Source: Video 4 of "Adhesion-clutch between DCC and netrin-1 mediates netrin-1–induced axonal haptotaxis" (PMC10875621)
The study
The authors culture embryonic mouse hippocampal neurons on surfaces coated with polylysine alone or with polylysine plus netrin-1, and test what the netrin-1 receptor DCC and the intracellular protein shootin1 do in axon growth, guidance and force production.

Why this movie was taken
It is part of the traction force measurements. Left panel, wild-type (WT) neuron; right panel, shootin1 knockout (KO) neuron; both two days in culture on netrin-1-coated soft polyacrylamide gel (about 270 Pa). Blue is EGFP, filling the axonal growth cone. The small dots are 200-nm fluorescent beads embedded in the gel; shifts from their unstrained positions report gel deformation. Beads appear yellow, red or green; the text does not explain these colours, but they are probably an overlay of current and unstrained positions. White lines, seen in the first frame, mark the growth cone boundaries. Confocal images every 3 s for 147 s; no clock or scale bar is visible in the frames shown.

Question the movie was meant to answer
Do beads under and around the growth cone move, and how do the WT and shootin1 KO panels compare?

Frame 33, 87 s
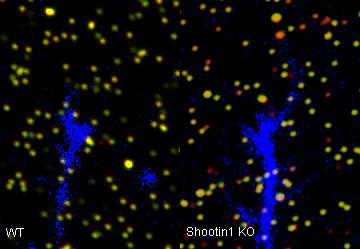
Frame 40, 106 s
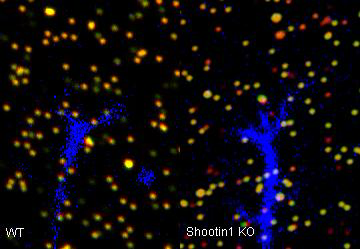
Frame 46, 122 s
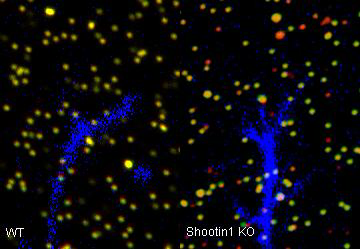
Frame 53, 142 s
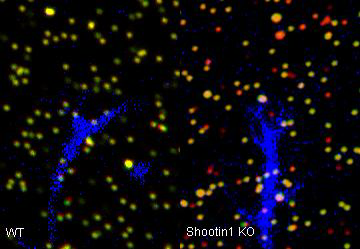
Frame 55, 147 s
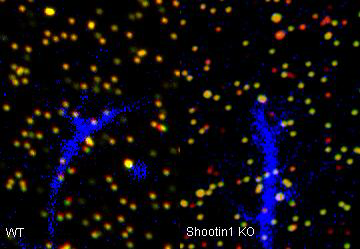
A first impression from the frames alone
The KO shaft pulls one bead by most of its width for about a minute, then lets go within seconds. Seen: the bead separates from its presumed unstrained image from about 84 s. The separation reaches most of a bead's width by about 98 s, holds to about 142 s, and is close to overlap at 147 s, while the side process remains visible. Distant KO beads show nothing similar. Established: an elastic gel recoils quickly when a load is released. Inference: the KO neuron has a strong, shootin1-independent grip in shaft filopodia or a nascent branch, so its pulling may be mislocated rather than lost. Traction measured only inside the cone outline would miss this. EGFP does not show what pulls, and the bead lies close to the text label.

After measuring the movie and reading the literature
One bead tugged beside a knockout axon
Beside a thin side process on one axon lacking shootin1, one bead in the soft gel moves about 0.2 micrometres toward the axon, stays there for about 45 seconds and then moves most of the way back within about 9 seconds, outside the region where the authors measured force; what pulled it was not tested.

In this movie one neuron lacking shootin1 sits on a soft netrin-1 gel whose beads report pulling. The authors measured force under the growth cone. The first reader noticed one bead beside the axon, next to a side process, that seemed pulled and then released.

What could not be tested comes first. There is no actin or adhesion marker, no DCC block and no bead depth, and only one KO cell. The cause is therefore inferred.

The movement is real: one bead, one event. Red (displaced) and green (original) overlap until about 60 s. Red then moves toward the axon, reaches 3.5 px by 93 s, stays at 3.1-4.1 px until 138 s and falls to 0.9 px at 147 s, the last frame. That is about 0.2 um by the figure's scale bar. Green is static, and red leaves its original site and returns. The authors' Figure 4C shows the same pair outside the outline, without comment.

How unusual is it? With a strict tracker, 1 of 30 beads near the KO cell shifts more than 2 px for three frames, against 3 of 26 near the WT cell, 10 of 35 near a netrin-1 neuron in Video 1 and 0 of 25 on polylysine; far from cells it is 0 of 174. The KO event lasts longest, 20 frames. But a shaft bead in the netrin-1 neuron moves as far. Thus large shifts beside axons are not peculiar to the knockout, and the idea that its pulling is mislocated rather than lost is not supported. Knockout cones also keep some traction (Figure 4D).

The likeliest cause, at about 65%, is a small local grip that draws the gel and then lets go. Several measurements do not help it. EGFP in the side process rises steadily from the start and does not fall at release; EGFP at the bead falls. The process lies above the bead, and a bead half a micrometre away does not follow. Dragging of a loosely held bead remains possible, at about 25%. A textbook estimate gives a few tens of piconewtons, so 'strong' is not shown.

The nearest opened paper outside the source, PMC6080949, uses the same assay under growth cones. Intermittent traction of hippocampal neurons is already described, and Chan and Odde's filopodial traction work is cited but was not opened. What is left is one load-and-return beside one knockout shaft. Bead tracks along many WT and KO shafts, with an actin marker, would decide whether it matters.

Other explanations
(1) A loosely held or surface-exposed bead is dragged by a process or membrane, without real strain of the gel: about 25%. For: the bead 0.55 um away does not follow. Against: return most of the way to its original site. A z-stack or bead depth would decide; not available. (2) Label, overlay or focus artefact: about 4%. Against: green static, red intensity conserved, label masked, and the same pair printed in Fig. 4C. (3) Strain passed on from the growth cone, or drift: about 3%. Against: 0 of 43 far KO beads pass the threshold and beads between cone and event shift 0.5 px or less. (4) Add-on claim that KO pulling is relocated from cone to shaft: about 3%. Came out against: KO 1 of 30 near-cell beads versus WT 3 of 26 and netrin-1 10 of 35; a shaft bead of a netrin-1 neuron moves as far; KO cones still pull (Fig. 4D mean about 5 versus 11 pN/um2, read off the plot).

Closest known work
Nearest opened: PMC10875621 (the source itself; the same bead is visible in Fig. 4C, not discussed or measured). Nearest opened paper outside it: PMC6080949 (passages on traction): same laboratory assay, beads and netrin-1/shootin1, scored under growth cones; no shaft event in the passages returned. PMC4624864 (opened, passages): fluctuating traction in DRG growth cones; states that rat hippocampal neurons show highly intermittent tension, citing Koch 2012. PMC4493769 (opened, review passages): clutch loading, weak hippocampal traction. PMC3749134 (opened, passages): hippocampal filopodia about 5 pN, lamellipodia up to 20 pN. PMC9624305 (opened, passages): neuronal traction on soft gel. Chan & Odde 2008, 'Traction dynamics of filopodia on compliant substrates': not opened; a lead through citations, load-and-fail from memory. What is left as new: one load-and-return beside the axon shaft of one labelled shootin1 KO neuron.

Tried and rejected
First tracker's largest WT values were mostly dim beads captured by a bright neighbour (three viewed); replaced by the stricter recount, in which WT still keeps 3 of 26. My earlier statement that EGFP rises around the onset is withdrawn as evidence: control boxes show a steady rise from the start and no drop at release. Automatic cone/shaft classification failed in two panels and is not used. Neighbour correlation for a shared strain field: none coherent. Bead (227,291) is an elongated double bead, about 1 px. One script stopped with an error after printing the tracks used. Ten searches found no paper on shaft traction in shootin1 KO neurons; the search covers titles and abstracts only.

